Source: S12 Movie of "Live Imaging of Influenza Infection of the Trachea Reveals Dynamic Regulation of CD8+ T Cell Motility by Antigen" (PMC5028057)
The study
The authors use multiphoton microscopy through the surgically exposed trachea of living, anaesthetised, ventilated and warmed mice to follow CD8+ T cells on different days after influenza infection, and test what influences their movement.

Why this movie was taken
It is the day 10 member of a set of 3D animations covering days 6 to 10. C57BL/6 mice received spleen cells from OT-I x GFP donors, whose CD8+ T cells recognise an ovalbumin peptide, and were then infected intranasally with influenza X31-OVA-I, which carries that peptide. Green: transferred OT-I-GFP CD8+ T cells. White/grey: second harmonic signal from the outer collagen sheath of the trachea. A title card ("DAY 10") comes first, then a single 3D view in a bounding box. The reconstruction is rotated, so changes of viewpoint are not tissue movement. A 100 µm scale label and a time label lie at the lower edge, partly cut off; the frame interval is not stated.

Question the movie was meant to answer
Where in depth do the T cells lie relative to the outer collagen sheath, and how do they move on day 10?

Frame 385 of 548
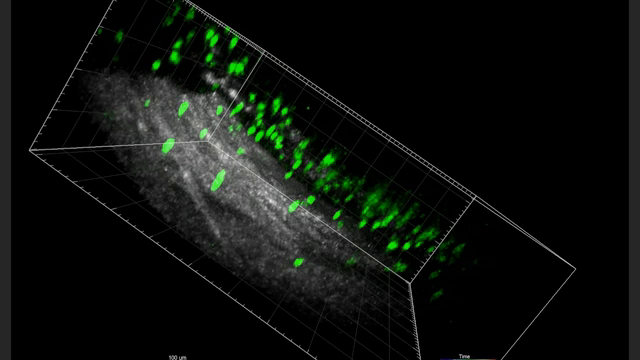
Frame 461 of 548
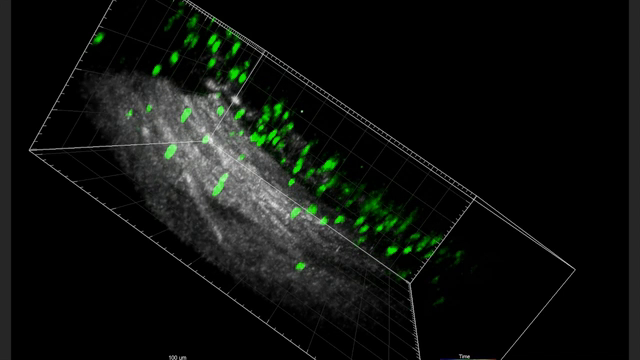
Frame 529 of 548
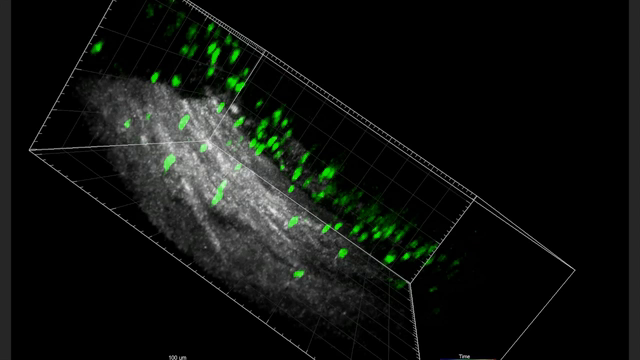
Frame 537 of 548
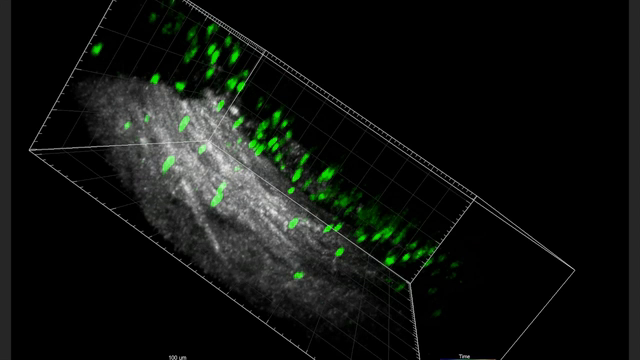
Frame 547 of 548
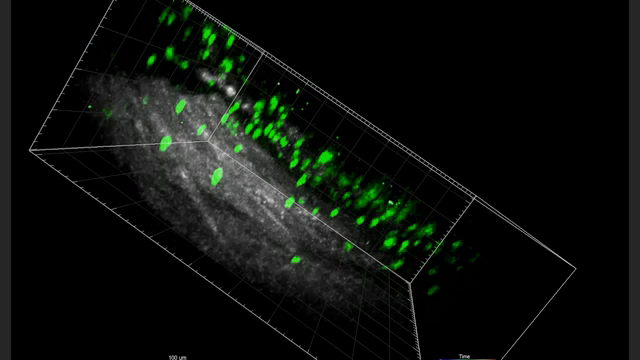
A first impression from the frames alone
Two motility states coexist: most OT-I cells stay local while a very few crawl many cell lengths. Seen: once time advances, most cells keep their places relative to fibres and neighbours, while two cells at the layer's inner margin crawl several of their own lengths. Known: by day 10 infectious virus is usually nearly cleared and early resident memory can begin to form. Inference: slow cells may be adhering (CD103, CD49a), sensing residual antigen or unhealthy, and fast cells may be searching or recently arrived. A split into two classes would be more informative than a general slowing, but two clear movers cannot establish it, and fast cells are undercounted.

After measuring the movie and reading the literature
Day-10 T cells: mostly still, some crawl briefly
Ten days after flu infection most killer T cells in this mouse windpipe stay put and a small minority crawl, often stopping and starting; this spread is already plotted in the paper, and the recording cannot tell whether it reflects two kinds of cell.

Two tests the claim needs came out empty. This recording cannot show whether there are two classes of cell: the bimodality test has no power at this share of movers and the mixture fit is fooled by a single skewed population. Cause cannot be tested, because nothing marks integrins, antigen or cell health.

What is seen is simple. S12 holds 20 time points of one field, and S6 appears to be the same field face-on. The tissue drifts, collagen and cells together. Once that is removed, 66 of 79 T cells never stray more than 10 um. Thirteen do, but eleven of those tracks contain a gap or a large step, so the safer figure is 8 of 79 cells making a straight run (8 of 77 in the side view). The two longest side-view tracks lie at the sheath-facing margin, as the reader said; one is visible by eye, the other may be a mislink.

The best reading is stop-and-go crawling in a graded population. Six of eight runners in S6, but only four of eight in S12, also paused outright, and only two of nine mobile cells were mobile in both halves. Against it, cells keep some individuality: correlation between halves is 0.41, and 48 of 71 stayed still in both. Lasting classes therefore remain possible. A lung study warns that short recordings falsely suggest a non-moving and a fast subset.

The source paper already reports the spread: most day-10 cells near arrest with a mobile tail (Figs 4C-E, 5E, 6E). It also discusses alpha-1 integrin retention, antigen and resident memory.

One by-product. Uncorrected S6 tracks show a hook in which the slowest half look straightest (index 0.69; speed-index correlation -0.67); correction gives 0.12 and +0.25, and simulated motionless cells with this drift give 0.75. Fig 5E has a similar arm, so drift may contribute to the published rise in meandering index from day 9 to day 10. This is inference, about 55%: one recording, 2D tracks, published values pooled over mice, drift handling not stated where I read, and my raw median (0.56) exceeds the published mean (about 0.35). It would not weaken the paper's finding of arrest.

Next: hours-long, drift-corrected 3D tracking in several mice with integrin marking.

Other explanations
1. Two lasting classes (for example adherent resident-memory precursors versus searching or newly arrived cells), about 20%. For: half-to-half correlation, 48 of 71 still in both halves, runners without pauses, S12 BIC. Against: pauses in 6 of 8 S6 runners; 2 of 9 mobile in both halves.
2. Position effect, movers at the open margin next to the sheath, about 10%. For: the longest S12 tracks lie there. Against: crowded cells are harder to track, so biased; not tested.
3. Dying or photodamaged still cells, about 5%. For: share of 4-step windows above 8 um falls from 6.1% early to 3.0% late on day 10, and 18% to 10% on day 9. Against: many still cells persist; the paper argues against apoptosis only for day 9. Untested here.
4. Movers produced by mislinking, about 5% for all of them, likely for some: 11 of 13 have a gap or a large step. Against: one cell is followed by eye and 8 strict runners remain. Drift explains nearly all raw motion of still cells.

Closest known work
PMC5028057 (source; most of Methods, Results and Discussion read): the same spread on day 10, as pooled distributions. Not tested: classes or switching.
PMC5647329 (passages read; effector CD8 T cells in LPS-injured lung) is the nearest outside result: individual cells switch between confinement and fast relocation, and short recordings misleadingly suggest a non-moving and a fast subset. Same caution; differs in tissue, no virus, up to 3 h drift-corrected tracking.
PMC3606384 (passages read; influenza lung): day-10 T cells scan fast on collagen (11.2 um/min), slower on day 14. Differs: lung, much faster cells.
PMC8462271 (abstract only): CD49a/CD103 lung memory subsets.
Left as new: nothing on the motility spread itself; only the drift caveat on day-10 meandering index, an inference.

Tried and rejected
Global phase correlation left 8 px residual drift, probably because the fixed box pins it; replaced by affine correction from cells, checked against masked second-harmonic blocks. Mixture BIC rejected. Dip test rejected for lack of power. The loose switching count (14 of 14 tracks) rejected, since reversals and mislinks can produce it; replaced by the strict count. No absolute day-10 speeds: time label cropped. Frame 547 excluded as restart.

